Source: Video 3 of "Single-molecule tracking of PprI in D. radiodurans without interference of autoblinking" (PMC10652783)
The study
The authors want to track single molecules of the DNA repair factor PprI, tagged with the photoconvertible protein mMaple3, in live bacteria. Earlier work reported that unlabelled bacteria can show spurious blinking fluorescent spots ("autoblinking"). They compare wild-type and tagged cells in three media: rich TGY, PBS and minimal medium (MM).

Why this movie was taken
It is the unlabelled wild-type sample in MM. Cells carry no added fluorescent marker, so any signal is the cells' or medium's own fluorescence, or camera noise. Cells were started in TGY, then grown and imaged in MM on an agarose pad. After pre-bleaching with strong 561 nm light, they were filmed by near-TIRF (HILO) with low 561 nm excitation and weak 405 nm activation. Single greyscale panel, 300 frames, 0.01746 s per frame, about 5.2 s. Scale bar 5 µm.

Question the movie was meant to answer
What background and spot-like fluorescence do unlabelled cells give in MM, how bright is it, where is it, and how long does each spot last?

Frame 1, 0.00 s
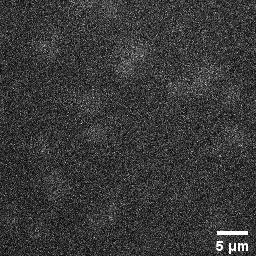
Deinococcus radiodurans is a coccus about 2 µm across that stays joined in pairs and tetrads after division, under a thick layered envelope. It survives heavy DNA damage partly because PprI, a protease, cleaves the repressor DdrO and so releases the repair genes. These wild-type cells carry no mMaple3, so PprI itself is invisible and any light must come from the cells' own molecules, the medium or the camera. Flavins absorb little at 561 nm, and carotenoid-free mutants of this species blink as much as wild type; earlier work traced the blinking mainly to medium fluorophores that bind briefly to the plasma membrane (PMC6145920). This movie cannot identify the emitters. The test is whether cells in minimal medium produce blinking spots that could be mistaken for a single tagged PprI molecule.

At the start, just after pre-bleaching, the cells give only a weak, diffuse glow. Hazy patches, several of them paired, rise barely above the noise, as groups of pairs and tetrads would, although no cell outline or septum can be resolved in a single exposure. The glow probably comes from many dim emitters left after bleaching, spread through the cell or its envelope. No patch contains a convincing compact spot: the bright grains are about a pixel wide and also lie between the patches, as camera noise would. One frame cannot exclude rare, brief blinks.

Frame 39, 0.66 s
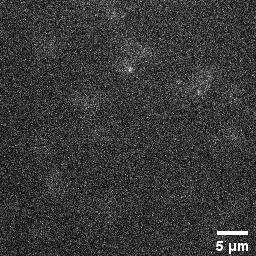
The unlabelled cells now produce brief, compact flashes on top of their diffuse glow, the autoblinking this control was meant to detect. At 0.23 s a bright spot lights up in one half of a paired cell patch. It is absent in the exposures at 0.21 and 0.24 s, so its bright emission fits within one exposure of 0.017 s. A weaker single-exposure flash follows at 0.49 s in a separate tetrad-like group. By 0.66 s a second clear spot shines in the other half of the paired patch, about 3 µm from the first, so probably a separate emitter in another cell. The neighbouring patch has a fainter, less certain spot. The clear spots span several pixels, unlike camera noise, and lie within cell patches.

In earlier work on this species such flashes came from fluorophores, mostly from the medium, that bind the plasma membrane and leave again, at a rate not changed by 405 nm light (PMC6145920). The same process probably acts here; a molecule returning from a dark state or drifting through focus would look similar. With no mMaple3 present, such flashes could be mistaken for PprI. The diffuse glow shows no clear trend beyond flicker.

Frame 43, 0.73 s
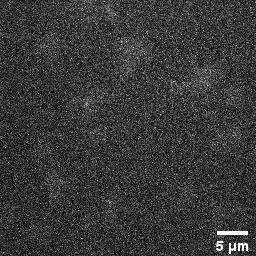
The emitter that flashed at 0.66 s switches off within two frames, while the cell around it keeps its diffuse glow. The cell has therefore not left the focus; one small source has gone dark, bleached or detached. The spot is already dimmer at 0.68 s, as expected if it turned off partway through that exposure, and is gone by 0.70 s. It stays within about 0.15 µm over those two frames, whereas a small molecule free in the cytoplasm would probably blur or shift by several tenths of a micrometre. The emitter is more likely bound to the envelope or another large structure, though two noisy frames are weak evidence.

A third cell group shows a faint compact spot at 0.73 s, not yet convincing at 0.72 s, so autoblinking is probably not confined to one group. One exposure leaves it uncertain. The uncertain spot in the neighbouring patch lasted a single frame, and another bright point at that patch's edge at 0.73 s could still be noise.

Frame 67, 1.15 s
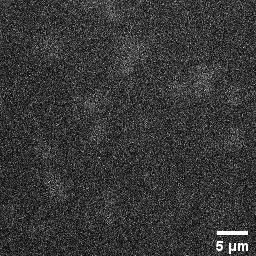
A two-cell group that had been silent gives a clear autoblink at 0.75 s, absent at 0.73 and 0.77 s, so its bright emission fits within one exposure. No other clear flash follows up to 1.15 s, so bright blinks in minimal medium are sparse as well as brief. The uncertain point at the edge of the neighbouring patch does not return and cannot be told from noise.

The third group's faint emitter, by contrast, does not simply go out. Its spot is too weak to stand out in most single exposures, but it is visible again at 0.86 and 0.89 s, and the exposures from about 0.72 to 1.15 s together show a steady excess at that one place, which was not there before about 0.7 s. A dim emitter has probably become fixed in that cell and flickers there, a different behaviour from the one-exposure flashes. Repeated binding of different molecules at a single favourable site would look the same.

The cell groups keep their positions and diffuse glow, with no decline beyond flicker. The glow probably comes from many weak fluorophores that the low 561 nm light bleaches only slowly, or that are replaced about as fast as they bleach; 0.4 s is too short to separate these.

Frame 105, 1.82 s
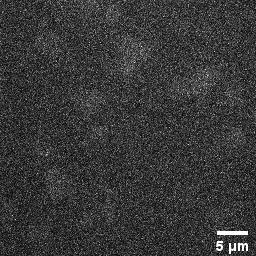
Clear autoblinks return in four different cell groups, ending the quiet spell. A cell of the third group flashes at 1.19 s, dimly also at 1.20 s, and a small chain of cells flashes at 1.36 s. The brightest flash comes at 1.48 s, near the margin of one cell in the brighter half of a paired patch, and is absent at 1.47 s. A weaker spot appears in the same cell at 1.50 s, about 0.7 µm away, and after a dark exposure at 1.52 s another lights at 1.54 s between the two. These could be several emitters, or one moving within the cell. A separate group also flashes at 1.54 s, for one exposure.

Each host keeps its glow afterwards, so small sources switched off, bleached or detached while the cells stayed in focus. The position near the margin would suit an emitter at the plasma membrane, where earlier work places autoblinking (PMC6145920), but here it could equally lie on the cell's top or bottom surface or inside it.

At 1.82 s one cell of a two-cell group gains a fainter point, probably the start of a weak blink. The third group's faint fixed emitter still adds light at the same place, and the diffuse glow shows no decline beyond flicker.

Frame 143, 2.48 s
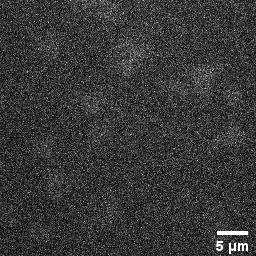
An emitter in the cell that flashed at 1.48 s blinks once more at 1.92 s, for a single exposure: it is absent at 1.90 and 1.94 s. This spot is broader and dimmer at its peak, as an emitter that moved during the exposure or sat slightly out of focus would be. It lies about 1 µm from the 1.48 s flash, nearer the middle of the cell, several times further than the position error, so one stationary emitter that recovered from a dark state cannot explain both. Separate emitters binding in the same cell, or one mobile emitter, are more likely.

The faint point at 1.82 s persists to 1.85 s and is dark by 1.89 s, so it is probably a weak real blink of about three exposures. An outer cell of the third group then flashes clearly at 2.18 s, fading over the next one or two exposures. Weaker brightenings in other groups at 1.97, 2.01 and about 2.3 s are less certain.

The third group's faint fixed emitter remains, and the cell glow persists without a clear decline. Sustained background, brief flashes and one long-lived dim spot therefore look like three kinds of signal.

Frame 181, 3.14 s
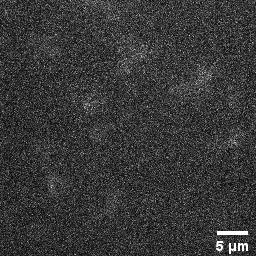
The unlabelled cells blink in several groups, and the clearest emitter sits in a very dim cell pair. It lights abruptly at 2.86 s, is still bright at 2.88 s, and returns at the same place, within about 0.2 µm, at 2.92 and more weakly until about 2.99 s. An emitter that flickers yet holds its position for over 0.1 s is more likely bound to the envelope or another large structure than free in the cytoplasm, where it would leave such a spot within one exposure.

Weaker brightenings come from other cells: one in the cell that flashed at 1.48 s lasts about three exposures at 2.62–2.65 s, one in another group spans 2.71–2.74 s, and that same group gains small points at 3.13–3.14 s. The brightening at 3.04 s in a small, dim patch does not rise above noise.

Emitters are therefore spread across the cells rather than confined to one group. Their range of brightness could reflect different fluorophores, depth in the thin illuminated layer, or partial exposures. The third group's faint fixed emitter is still present, and the brighter groups keep their haze without clear decline.

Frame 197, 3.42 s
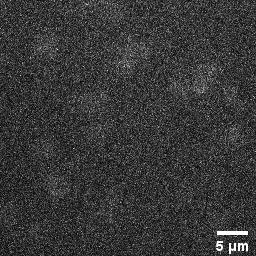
A cell group cut off by the edge of the field blinks clearly. Its compact spot is bright at 3.30 and 3.32 s, with weaker light at the same place from 3.28 to 3.35 s, so it was on for roughly 0.04–0.09 s. It shifts by only about 0.1 µm between the two bright exposures, so this emitter is more likely bound to the envelope or another large structure than free in the cytoplasm.

The third group's dim fixed emitter then brightens sharply at 3.39 and 3.40 s and is dark again at 3.42 s. Its position does not change, so the same site, which had been faintly lit since about 0.7 s, now flashes. Such flicker at one place suits a bound molecule switching between brighter and darker states, or rapid rebinding at a single site.

The points seen at 3.14 s fade by about 3.18 s, and a single-exposure brightening at 3.25 s in another group is weak. The diffuse pool shows no clear loss, so blinking and steady glow still look like separate sources.

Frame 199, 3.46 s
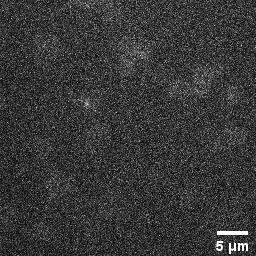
The dim fixed emitter in the third cell group comes back on abruptly at 3.46 s, after going dark in the exposures at 3.42 and 3.44 s. It returns to within about 0.1 µm of where it shone at 3.39–3.40 s, so this is most likely the same bound molecule leaving a short dark state of about 0.035 s, not a new emitter arriving by chance. A second fluorophore binding at the same site would look identical. The rise to full brightness takes about one exposure (0.017 s), as expected if a single molecule, or a very few, switched; a gradual build-up of pigment or a metabolic change would probably be slower and spread through the cell.

A faint tail beside the spot could be movement during the exposure, a second emitter or noise. How long the emitter stays on is still unknown. Another group brightens weakly at 3.46 s, within flicker, and the diffuse cell glow is otherwise unchanged.

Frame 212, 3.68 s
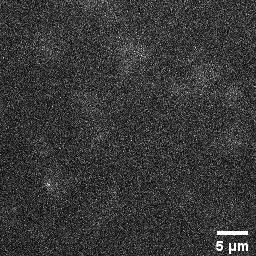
The third group's fixed emitter shines for two exposures, 3.46 and 3.47 s, then goes dark at 3.49 s and does not return in this interval. The steady excess of light at its site, present since about 0.7 s, vanishes with it, while the host cells keep their haze. A source that flickers for about 2.8 s and is then lost within one exposure fits one molecule, or a very few, finally bleaching or detaching. An emitter this long-lived is unlike the one-exposure flashes and could pass for a bound tagged protein.

The paired group gives a separate clear flash at 3.47 s, dimmer at 3.49 s and gone by 3.51 s. Small points at 3.49 and 3.56 s in the cell that flashed at 1.48 s may be weaker blinks; they lie about 0.6 µm apart. A faint spot in the small chain of cells holds its place from 3.60 to 3.63 s.

An emitter in yet another group then switches on: a compact spot stands out from that group's glow at 3.68 s but is absent at 3.65 and 3.67 s. Its duration is still open. The diffuse glow varies only within flicker.

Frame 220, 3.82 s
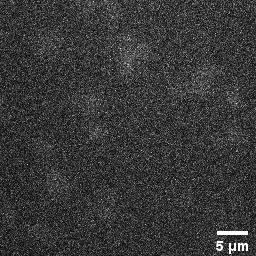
The emitter that lit at 3.68 s stays on for three exposures and is brightest at 3.72 s, then falls to a faint trace at 3.74 s and is gone by 3.75 s, while its host cells keep their haze. It was therefore on for about 0.05–0.07 s. Its position jumps by about 0.55 µm between 3.68 and 3.70 s, and by about 0.65 µm to 3.72 s, far more than the position error. This emitter, unlike the fixed one in the third group, probably moves along or within the cell; several emitters lighting in turn would look similar. A moving spot of this kind is the sort of artefact that could be tracked as a diffusing PprI molecule.

Two weaker brightenings follow: one at 3.75 s in another group is no clearer than noise, and one at 3.77 s in the paired group is a little stronger. A small point at 3.81 s and faint points at 3.82 s are also within noise.

The diffuse pool shows no lasting loss, so each blink still removes only a tiny share of the cells' fluorescence.

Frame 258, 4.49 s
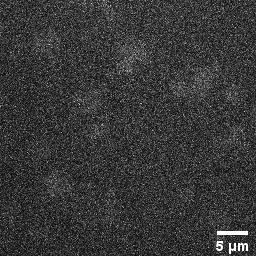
The unlabelled cells go on autoblinking at first, then fall quiet. The paired group flashes at 3.86 s for one exposure, then more brightly at 3.89 and 3.91 s about 1.2 µm away, so probably from a second emitter in that group. At 3.93 s a small compact spot appears near the edge of the field for a single exposure, absent at 3.91 and 3.95 s. Its host is a very dim cell pair, whose outline emerges only when many exposures are averaged, so this blink too belongs to a cell. At 4.00 s the cell that flashed at 1.48 s blinks again for one exposure, about 0.6 µm from the earlier spot. Weaker spots appear in another group between 3.93 and 3.98 s.

After a single weak brightening at 4.21 s no convincing spot appears in any exposure up to 4.49 s, so this quiet is real and not a gap in sampling. Such pauses are expected if rare emitters switch on or bind at random. The main groups still glow at 4.49 s, so weak excitation has not visibly depleted their diffuse fluorophores.

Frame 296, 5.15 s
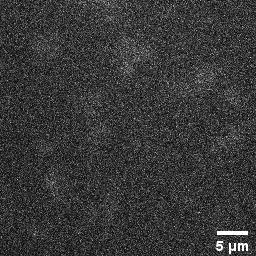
The unlabelled cells autoblink more often now than in most of the recording, so about 5 s of weak illumination has not exhausted their emitters. The paired group is the most active. Weak spots come at 4.54 and 4.59–4.61 s, another holds for three exposures at 4.66–4.70 s, and then a strong emitter shines at 4.75, 4.77 and 4.78 s and is off by 4.80 s. It creeps by about 0.5 µm over those three exposures, as a slowly moving or loosely bound molecule might. The group cut off by the edge of the field blinks at 4.85–4.87 s. At 4.99 s the cell that flashed at 1.48 s gives one of the brightest flashes of the movie, confined to one exposure.

A fixed emitter in another group follows, flickering from 5.01 to 5.12 s within about 0.1 µm, so some bound emitters stay visible for at least 0.1 s. A fainter source lights at about 5.03 s in a very dim cell pair and is still on at 5.15 s.

The main groups still glow. Wild-type cells in minimal medium therefore show a lasting haze plus sparse blinks that are fixed or moving, mostly brief but sometimes longer. A short, isolated spot in a tagged cell would be weak evidence for PprI; how often such errors arise needs comparison with tagged cells.

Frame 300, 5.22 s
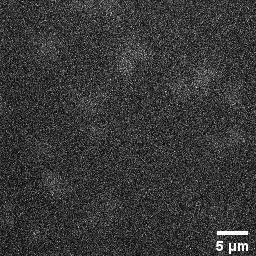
A faint emitter in a very dim cell pair stays on to the last frame, while the other cell groups show only steady glow and no clear new blink. The source is seen at the same place in all five exposures from 5.15 to 5.22 s. It had already lit by about 5.03 s and faded only briefly near 5.13 s, so it has been visible for at least about 0.19 s, and its end is not recorded. It holds its position within about 0.1 µm, which favours an emitter bound to the cell envelope or another fixed structure over one free in cytoplasm. Its host is the cell pair whose outline emerges when many exposures are averaged, although an emitter on the glass beneath the cell would look the same. Duration alone may therefore not separate background emitters from tagged PprI.

A brightening in one half of a paired group at 5.20 s is within flicker, and the diffuse pool shows no loss beyond it over this interval.

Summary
Unlabelled Deinococcus radiodurans cells, in pairs, tetrads and small clusters, give two main kinds of background light. A weak, diffuse glow remains after pre-bleaching and lasts to 5.22 s, falling by only about 3%. It probably comes from many dim fluorophores in the cell or envelope; averaging many exposures brings out cells about 2 µm across, some with brighter rims or septa. On top of it, single emitters autoblink in most groups, about twenty times clearly, for example at 0.23, 0.66, 0.75, 1.48, 2.18, 2.86, 3.32, 3.72, 4.77 and 4.99 s. Each host keeps its glow when a flash ends. Some emitters stay fixed and flicker, one at a single site from about 0.7 to 3.48 s, and others shift by half a micrometre between exposures. Earlier work explains autoblinking in this species by fluorophores, mostly from the medium, that bind the plasma membrane briefly (PMC6145920); recovery from dark states or movement through the illuminated layer could look similar here. PprI is invisible because it carries no tag.

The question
The movie answers most of it. Where: almost every convincing spot lies on a cell, although cells cover only about a seventh of the field, and dim pairs near the field edge host some. How bright: clear flashes peak roughly 5–13 times above the mean cell glow, but there are no photon counts. How long: most clear flashes are bright for only one exposure (0.017 s), others for two to four (3.68–3.72, 4.75–4.78 s), and a few fixed, flickering sources last longer: about 0.1 s (5.01–5.12 s), at least 0.19 s (5.03–5.22 s) and about 2.8 s (0.7–3.48 s). Bright blinks are sparse, with a gap from 0.75 to 1.19 s. Exact position in the envelope is unresolved. By the same criterion, the companion wild-type movie in PBS shows a similar spot density, and tagged cells in minimal medium show roughly thirty times more per cell area, though noise and display scaling differ between the movies.

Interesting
First, one site in a three-lobed group is lit from about 0.7 to 3.48 s, with short dark gaps near the end (3.42–3.44 s), and then lost within one exposure. I am confident of the fixed site and its end, less sure that it is one molecule; repeated binding at one spot could do the same. Photon counting and step analysis at higher signal would test this.

Second, one cell flashes repeatedly (1.48, 1.92, 4.00, 4.99 s), but at places up to 1 µm apart, so a single stationary emitter is unlikely. Several binding events, or one mobile emitter, fit better. Washing out the medium, with a membrane stain in another channel, would separate these.

Third, spots are more frequent in the second half than the first (about 32 against 15), although the difference is weak for the clear ones alone. Chance, or a growing supply of emitters, could explain it. Earlier work found a constant rate unaffected by 405 nm light (PMC6145920), so longer recordings with and without 405 nm are needed.

